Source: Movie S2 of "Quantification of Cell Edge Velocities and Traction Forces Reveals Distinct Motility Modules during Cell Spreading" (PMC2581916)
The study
The authors let immortalized mouse embryonic fibroblasts settle and spread on fibronectin-coated cover glass, film them, and use their own software to measure how the whole cell edge moves over time. They also measure traction forces and test drugs.

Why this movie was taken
It illustrates the edge analysis on one spreading cell; no drug treatment is mentioned. Left: total internal reflection fluorescence (TIRF), 20× objective, which lights only dye within about 100 nm of the glass; the spreading protocol loads cells with calcein red-orange. The computed outline is coloured by velocity perpendicular to the edge: reds mean outward movement, green little movement, blue inward movement; the full colour scale is not in the frames. Right: the velocity map, with time running left to right and position along the edge vertically; a vertical bar marks the current time. The map is cut at the cell's right-most point, and positive positions run clockwise. The printed clock runs from 0 to 468 s, about 2 s per frame. Scale bar 20 µm.

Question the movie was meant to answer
How does the velocity of the cell edge vary around the periphery and over time as the cell spreads?

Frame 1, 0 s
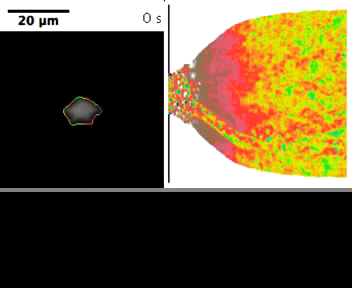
A fibroblast that has just settled on fibronectin is making its first contact with the glass. In such cells, integrins bind fibronectin and signal through Rac and the Arp2/3 complex to assemble branched actin, which pushes the membrane outward. Membrane tension, retrograde actin flow and myosin II contraction oppose that push, so edge velocity reflects the balance between them. From other work, spreading fibroblasts usually pass from tentative early adhesion through fast, continuous protrusion to slower spreading with local protrusion and retraction. The experiment asks where and when this cell's edge advances, stalls or withdraws.

At 0 s the cell touches the glass over a patch only about 12 by 9 µm. Because TIRF excites calcein only near the glass, this is the footprint of closely apposed cytoplasm; the rounded body above is probably wider, and actin and integrins are not labelled. The footprint is angular and its edge is uncoordinated: outward segments alternate with nearly still ones, and one pointed corner reads as inward. I take this as the tentative adhesion phase, though a dim, small patch also makes the outline noisy. The map, already drawn in full, shows this patchwork lasting roughly the first minute, before fast advance around most of the periphery.

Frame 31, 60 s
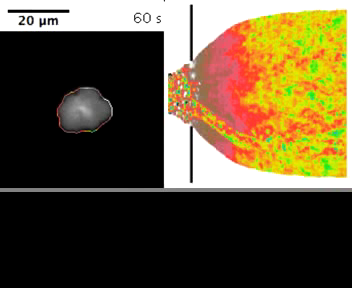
The fibroblast is moving from tentative contact toward sustained spreading. Its footprint grows to about 18 by 15 µm, more than doubling in area, because gains outweigh losses several-fold even while the edge is uncoordinated. Pointed corners appear and vanish within about 10 s; the outline smooths to an oval near 48 s, but another corner forms and is lost between about 52 and 60 s. Failed early contacts could do this, and so could small blebs touching the glass, since the same study shows fibroblasts blebbing in this first phase; calcein alone cannot separate them. Calcein also brightens by about a quarter, most strongly in the middle, as more cytoplasm comes close to the glass. Some of this growth could therefore be the round body settling rather than actin-driven protrusion.

At 60 s the coordination is still uneven. The edge at and just counterclockwise of the map's cut has advanced about 1–1.5 µm in the last 10 s, which fits local Rac–Arp2/3 activation, while the edge opposite the cut turned inward near 52 s and has barely made up the loss. Roughly a quarter turn clockwise from the cut, a short stretch is nearly still, apparently where the map's persistent slow band begins. Weaker adhesion or locally higher contractility could explain it; neither is measured here.

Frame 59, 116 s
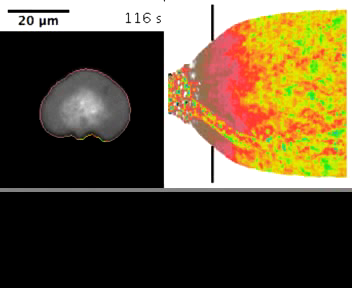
The fibroblast has entered fast, nearly isotropic spreading. Its footprint grows about 2.5-fold, to roughly 30 by 24 µm, and most of the edge advances about 6 µm, or 0.1 µm/s. This probably exceeds the rounded body's width, so settling alone, raised earlier, becomes a weaker explanation; actin polymerisation under integrin–Rac signalling is the likelier driver. The wide, even calcein rim fits a thin lamella spreading ahead of the thicker body, which probably gives the brighter centre.

Two sectors lag at first. A notch forms opposite the map's cut by 70–78 s, then its edge surges and fills it by about 106 s. The slow sector a quarter turn clockwise instead persists: its edge becomes scalloped, gains at most about 2 µm, and falls behind the lobes on either side, suggesting a lasting local block to protrusion or adhesion.

Widening eases by about a third, matching the map's shift to slower outward velocity. Rising membrane tension or dwindling spare membrane could contribute; neither is measured here.

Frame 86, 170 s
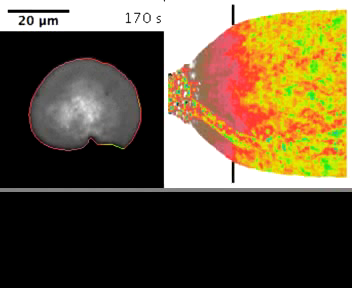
The fibroblast is still spreading fast, but its advance is slowing and becoming less even. Most of the edge gains about 3.5 µm, taking the footprint to roughly 36 by 30 µm, about 1.6 times its earlier area. Widening falls from roughly 0.16 to 0.11 µm/s between the first and second halves of the interval. By 170 s the edge around the map's cut has slowed to about 0.06 µm/s and the edge directly opposite to about 0.07, while the lobe clockwise of the cleft and the edge some two-thirds of a turn clockwise from the cut still move at 0.09–0.10, so this is not a simultaneous switch. A cell-wide rise in membrane tension might explain the overall decline; the staggered timing suggests local differences in actin assembly, adhesion or contractility.

The slow sector's scallops merge into one cleft by about 134 s. Its tip moves barely 1 µm while the lobe on its clockwise side advances past it, roughly doubling its depth. The cleft therefore deepens mainly because neighbouring edge outruns it, not by clear retraction. In bright field of the same cell, from a companion recording, the thick granular body lies almost against this sector, with little clear lamella between; whether that is cause or result is unknown. By 170 s the cleft's flanks are advancing, and the slowest edge lies toward the adjacent corner, so the local block I proposed is shifting along the edge.

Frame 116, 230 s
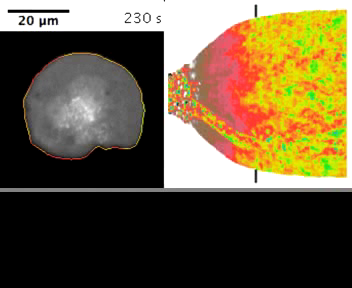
The fibroblast is leaving fast, continuous spreading for slower, locally varied protrusion. Its footprint reaches about 39 by 35 µm, roughly a quarter more area, but most of the edge gains only 1.5–3 µm. The shift remains staggered: edge just counterclockwise of the map's cut slows by about 200 s, edge opposite it by 210 s, and the far flank later, while the lobe clockwise of the cleft stays among the fastest. The smooth outline is becoming faceted as neighbouring stretches lose step. Rising membrane tension could lower speed everywhere, but the uneven timing probably needs local differences in actin assembly, adhesion or myosin contraction as well.

The cleft's tip, previously almost stationary, advances about 3 µm, mostly by 200 s, while the adjacent corner barely moves on that side and rounds off. The narrow cleft thus opens into a step beside the faster lobe, but the sector does not catch up: the step is still about 3 µm deep. Because the edge has crossed the place where it stalled, a permanent defect in the fibronectin beneath the cleft is unlikely; a limit on protrusion or attachment that eases without disappearing fits better.

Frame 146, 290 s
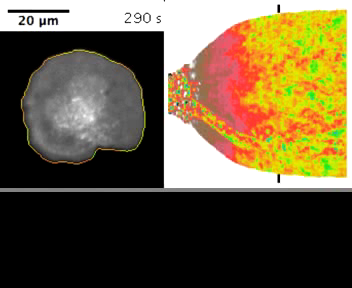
The fibroblast is now in slow, locally fluctuating spreading. It still gains area, but only about 8%, reaching roughly 40 by 37 µm. The fast lobe clockwise of the former cleft advances about 1.5 µm and most other edge about 1 µm or less, while the edge at the map's cut has practically stopped. Opposite the cut, stretches alternate between outward movement and near stillness within 10–20 s, and the outline there becomes scalloped. Local bouts of actin assembly losing ground to retrograde flow and myosin pull could produce this. Other fibroblasts show periodic edge contractions at this stage, but no regular rhythm is clear here.

The step left by the cleft pushes out around 250 s, then briefly reads inward at 260–270 s, so it steepens again as the lobe moves past.

Inside that lobe, a brighter calcein arc develops parallel to the edge, behind a darker rim. It may mark cytoplasm pressed closer to the glass behind a thinner or slightly lifted lamellipodium; without actin labelling, this remains a guess.

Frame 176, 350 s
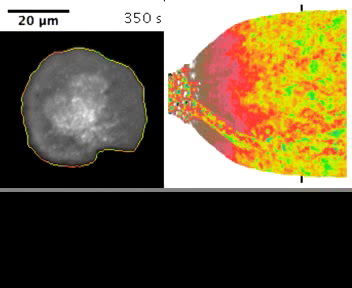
The fibroblast is approaching a balance between protrusion and resistance, with edge movement now mostly brief, local bouts. Its footprint gains only about 5%, reaching roughly 41 by 39 µm, and even the lobe's front advances about 1 µm in 60 s, some sixfold slower than the peak. Opposite the map's cut, the edge pauses at 310–320 s and gains almost nothing; at the cut, where it had seemed stopped, it moves out about 0.6 µm. That stop was therefore a pause, consistent with local actin assembly periodically gaining or losing ground to retrograde flow.

The lobe also spreads sideways, carrying the step about 1 µm toward the adjacent corner. The edge beyond the step dips slightly inward near 305 s and recovers, with almost no net change, and the corner sharpens, perhaps because firm attachment pins it between tensed stretches. Calcein streaks extend toward this side from the centre, possibly cytoplasm held near the glass along contractile bundles, but actin is unlabelled. The lobe's inner arc persists, only slightly fainter, so the closer apposition it may mark outlasts the individual edge bouts.

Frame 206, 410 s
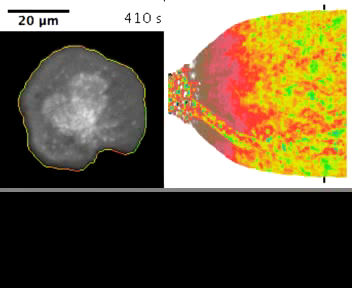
The fibroblast is close to a balance, with local pushes and pauses reshaping its edge more than enlarging its footprint, which gains only about 4% to reach roughly 42 by 41 µm. The lobe's front still creeps out about 1 µm and turns angular as its advance narrows to short stretches. Its flank facing the step briefly reads inward at 360 s, then holds, so its sideways spread has stalled.

Opposite the map's cut, a stalled or inward-moving patch appears by 370 s and shifts some 5 µm counterclockwise by 400 s, while edge just clockwise of it pushes out about 1 µm. Beyond that push, a second and broader stretch withdraws about 0.3–0.4 µm between 374 and 392 s, leaving it with almost no net gain, so advance and withdrawal alternate along this side. Lateral waves of protrusion and retraction are known in other spreading fibroblasts; these patches are only suggestive, though actin assembly and myosin pull could trade dominance this way.

The corner rounds as edge between it and the step advances up to 1 µm and its opposite flank turns slightly inward by 410 s. This weakens my firm-pinning idea and fits another temporary restraint. Small calcein spots are scattered through the lamella, about as numerous as at 350 s; they may be local close contacts or vesicles.

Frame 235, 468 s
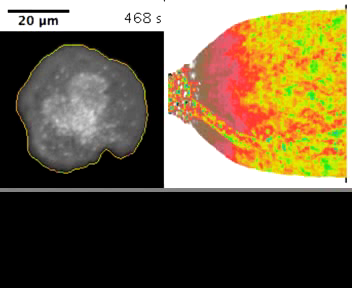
The fibroblast remains near balance, its footprint growing only about 4% to roughly 43 by 42 µm. Most edge gains about 0.4 µm in 58 s, more than tenfold below peak speed. Brief outward bouts and pauses still alternate, so this is slow spreading rather than arrest.

The old step narrows into a V-shaped cleft again. The lobe's flank resumes its sideways spread by up to about 1 µm and the corner pushes out 1–2 µm, both mostly by about 450 s, while the tip between them stays almost fixed, briefly reading inward at 440 s. As in the first cleft, neighbouring edge outruns a restrained stretch. The indentation never closed in between: it remained a step some 3–4 µm deep, so this sector has lagged throughout, which suggests a persistent though fluctuating local limit on actin assembly or adhesion, or stronger myosin pull. The lobe's angular tip withdraws by roughly 0.5 µm, mostly from 420 to 458 s, as adjoining edge advances, rounding it off.

Across the recording, edge speed followed a cell-wide program of tentative contact, fast spreading and slow fluctuation, with local differences superimposed. Membrane tension may set the overall decline, but these frames cannot show it.

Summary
A fibroblast settling on fibronectin spreads when integrin-triggered actin assembly pushes its membrane outward faster than membrane tension, retrograde flow and myosin II hold it back. That mechanism comes from other work; here calcein shows only cytoplasm close to the glass. From 0 to about 60 s the cell made tentative contact, with an uncoordinated edge and a footprint growing from about 12 × 9 to 18 × 15 µm; settling of the round body, or blebs touching the glass, may have contributed. It then spread fast and almost isotropically, reaching about 30 × 24 µm at 116 s with most edge advancing near 0.1 µm/s. One sector lagged and became a cleft. From about 116 s advance slowed, sector by sector, and by 230 s the footprint was about 39 × 35 µm. Thereafter brief local pushes and pauses, with occasional inward movement, added little area: about 41 × 39 µm at 350 s and 43 × 42 µm at 468 s. The cell was near balance but still spreading. The sequence fits the basal, fast radial and contractile phases described in other fibroblasts (PMC6310885), although regular contraction was not seen.

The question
Edge velocity varies mainly with time, and local differences are superimposed. It is patchy at 0 s, fast and outward around most of the periphery at 116 s, uneven and slower at 230 s, and a low-speed mosaic at 350 and 468 s. The main spatial exception is the slow sector about a quarter turn clockwise from the map's cut, a diagonal band in the map from about 60 to 200 s that later becomes a row of local fluctuations. The movie answers the question clearly for this cell, most directly in the map. The first minute is less certain because the footprint is small and dim. Late patches that shift along the edge only hint at lateral waves, no regular rhythm is evident, and the movie does not identify causes.

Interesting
1. The restrained sector never catches up. Its cleft opens into a step by 230 s, stays some 3–4 µm deep, and narrows to a V again by 468 s. Bright field of the same cell in a companion recording shows the thick body almost against this edge during fast spreading, with little clear lamella between. A lasting cortical or adhesion asymmetry could hold it back. I am confident of the lag, unsure of the cause. Imaging paxillin, myosin II and labelled fibronectin together, with local Rac photoactivation, would test it.

2. Sectors slow at different times: the edge near the cut before the opposite side, and the lobe beside the cleft last. This suggests local control added to any cell-wide tension rise. Confidence is moderate, from one cell. Membrane-tether measurements with actin and Rac reporters at several sectors would test it.

3. The central calcein changes from a compact bright area at 116 s to an irregular, lobed one at 468 s, while small spots accumulate in the lamella, mostly before 350 s. Cytoplasm may be reorganising against the glass, or dye may be entering vesicles. Confidence is low. Interference reflection microscopy with membrane and endosome markers would separate these.

